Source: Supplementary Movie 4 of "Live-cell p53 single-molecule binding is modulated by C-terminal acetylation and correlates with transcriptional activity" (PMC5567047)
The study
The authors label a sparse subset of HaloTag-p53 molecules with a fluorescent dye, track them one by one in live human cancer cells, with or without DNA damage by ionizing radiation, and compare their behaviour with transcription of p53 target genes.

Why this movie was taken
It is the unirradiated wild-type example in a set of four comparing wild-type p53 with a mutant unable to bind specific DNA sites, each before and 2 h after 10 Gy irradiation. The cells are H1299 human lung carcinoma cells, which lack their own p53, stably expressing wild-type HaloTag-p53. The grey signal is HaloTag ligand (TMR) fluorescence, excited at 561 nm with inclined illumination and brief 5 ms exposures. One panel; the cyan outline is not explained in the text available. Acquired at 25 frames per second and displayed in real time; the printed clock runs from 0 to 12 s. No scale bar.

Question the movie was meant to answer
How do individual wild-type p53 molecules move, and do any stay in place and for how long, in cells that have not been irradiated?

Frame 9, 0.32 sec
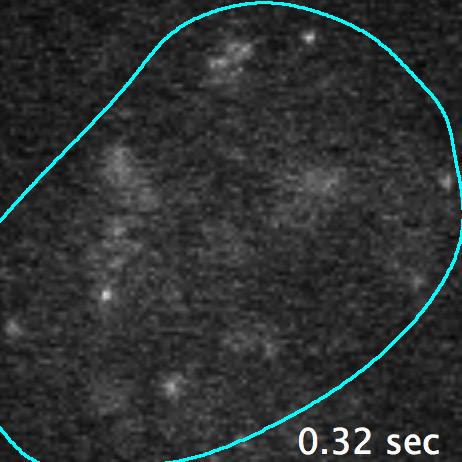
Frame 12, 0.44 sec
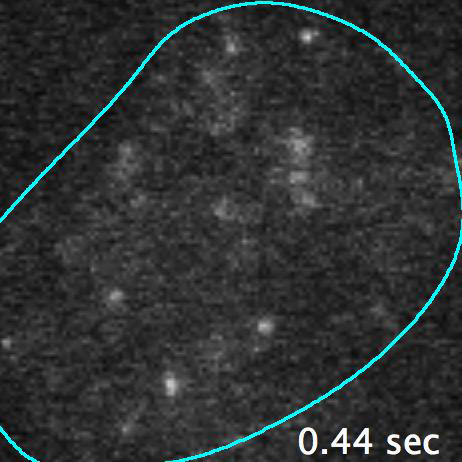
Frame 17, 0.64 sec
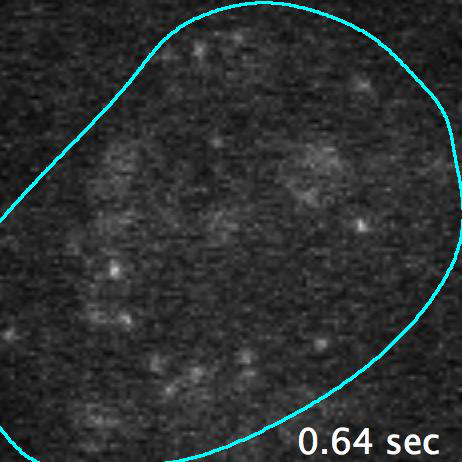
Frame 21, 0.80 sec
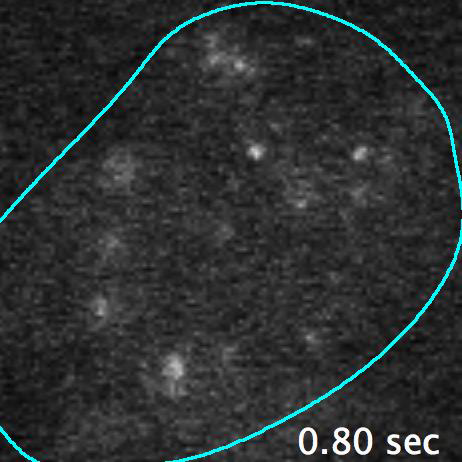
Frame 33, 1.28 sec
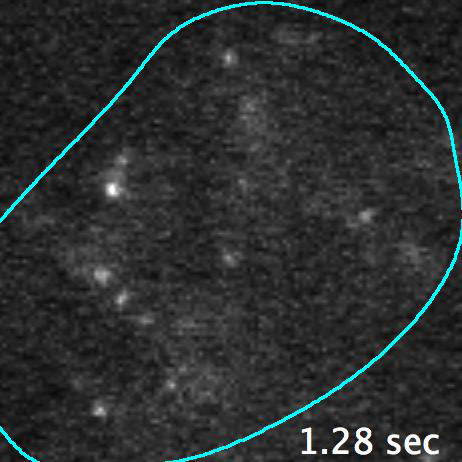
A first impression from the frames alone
A bottom-edge p53 hot zone is busy for about 3 s, then goes quiet. Seen: in nearly every sampled frame from 0.32 to 3.40 s, one or more p53 signals lie within one to two spot widths of the same place, as one spot, a pair, a trio or a smear. From 3.76 s to about 9 s the sampled frames show little or no compact p53 there. The notes treated this as a bound molecule amid neighbours or as revisits, and did not report the collective ending. Known: transcription factors can be locally concentrated for seconds by clustered weak sites or protein hubs. Inference: this may be a short-lived p53-rich neighbourhood that recruits several molecules and then dissolves or leaves the focal layer. Sparse labelling, focus drift and chance are serious alternatives.

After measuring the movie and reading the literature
Busy p53 patch fits binding and chance company
In one nucleus a small patch shows p53 spots in 77 of 78 frames (about three seconds) and then empties, but simulated molecules that bind and move independently make such a patch in 6-18% of nuclei, so a special p53-rich zone is not needed to explain it.

In an undamaged nucleus most p53 diffuses and a minority pauses on chromatin for seconds. The first reader saw a patch near the bottom edge that seemed to hold p53 for three seconds and then empty, and suggested a short-lived hub. What could settle that, a dense p53 label with a chromatin marker and focus reference, does not exist here.

The observation is real, for one patch in one nucleus. Compact spots appear in 77 of 78 frames from 9 to 86, 28 times as pairs or trios. Density is seven to ten times that of the rest of the nucleus, then zero in frames 131-220, with a partial return near 250-290. No frames repeat, and the surrounding ring keeps its spots.

A core of single-molecule brightness runs nearly unbroken and links as two long tracks; the other visitors are five tracks of three or four points and 23 of one or two. One or two slow molecules plus passers-by would give this. Against a simple bound molecule, the core steps 3.5 pixels per frame where the movie's other long tracks step 2.1-2.8.

Is the company around it surprising? Around the second half of the core it is about three times chance, 24 spots against 7.9. Among simulated independent molecules 4.2% of 931 long tracks do as well, and 18% of 144 nuclei contain one. The joint busy, crowded, then quiet patch arises in 18% of 208 simulated nuclei with H1299-like binding, 6% of 192 with weaker binding and none of 187 with almost none. Binding is needed; a hub is not. A post-hoc stricter rule gave 2.6-6%, so the patch is uncommon, though not beyond chance. The scan does find a planted hub.

In the other movies the strict pattern occurs in 0 of 3. A relaxed one occurs in 1 of 3, the irradiated mutant. Crowded patches without the quiet ending occur in 3 of 3, including both movies of the mutant that cannot bind specific sites. So crowding does not require site-specific binding.

The paper plots seconds-long binding in these cells but not this patch. A referee warned that molecules at this density cannot be linked unambiguously, which limits my tracks too. The nearest other paper I opened reports compact p53 sampling at 100-150 nm.

Seen: the patch, its core and its emptying. Untested: whether the core is chromatin-bound, whether neighbours are attracted, and whether bleaching, release or axial movement ended it; a glow in frames 87-101 leaves the last open. I put ordinary binding plus chance company at about 80%.

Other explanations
1. A short-lived p53-rich neighbourhood that holds several molecules and disperses: about 10%. For: companion excess, a mobile core, diffuse glow in frames 5-8 and 87-101. Against: the simulations above; crowded patches also in both mutant movies, which argues only against a need for site-specific binding.
2. A p53- or dye-bearing body partly outside the focal plane: about 6%. For: the glow. Against: compact spots of single-molecule brightness.
3. The whole region leaving focus near 3.4 s: about 3%. Against: the ring 25-80 px around keeps 0.57-0.87 spots per frame per 10^4 px in frames 8-130; the track at (107,223) stays sharp to about frame 108. Axial movement of the core alone is not excluded.
4. Noise, splice or compression: <1%.

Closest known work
PMC5567047 (source, opened in passages): same movies; seconds-long single-molecule binding, no collective patch.
PMC10575952 (opened in passages), the nearest other paper: p53 slows and samples DNA-dense regions compactly, with trapping at ~100-150 nm. Same protein; differs in scale (here ~0.6 um radius) and in analysing single trajectories, not collective on/off patches.
PMC5666676 (opened in passages): Bicoid hubs in fly embryos, with pair correlation and a Zelda-null control. Same idea of clustered events; different protein, system and strength of evidence.
PMC6307861 and PMC4095940: abstracts only.
Left as new: only the description of one patch in one nucleus, which chance plus binding can produce.

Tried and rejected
- First simulations used a guessed 32 nm pixel; repeated at an estimated 24 nm, same conclusion.
- All thresholds were set after seeing the patch, so the percentages are not formal p-values.
- Gaussian fits were unstable when companions were present, so defocus of the core was not shown.
- Periodicity analysis found about 4 and 8 px, probably compression blocks, and did not settle the enlargement.
- Simulations place molecules uniformly in the outline, not with the p53-poor zones; the null that keeps those zones, as the first reader asked, was not run.
- MCF-7 movies (Supplementary Movies 1-3) were not opened.

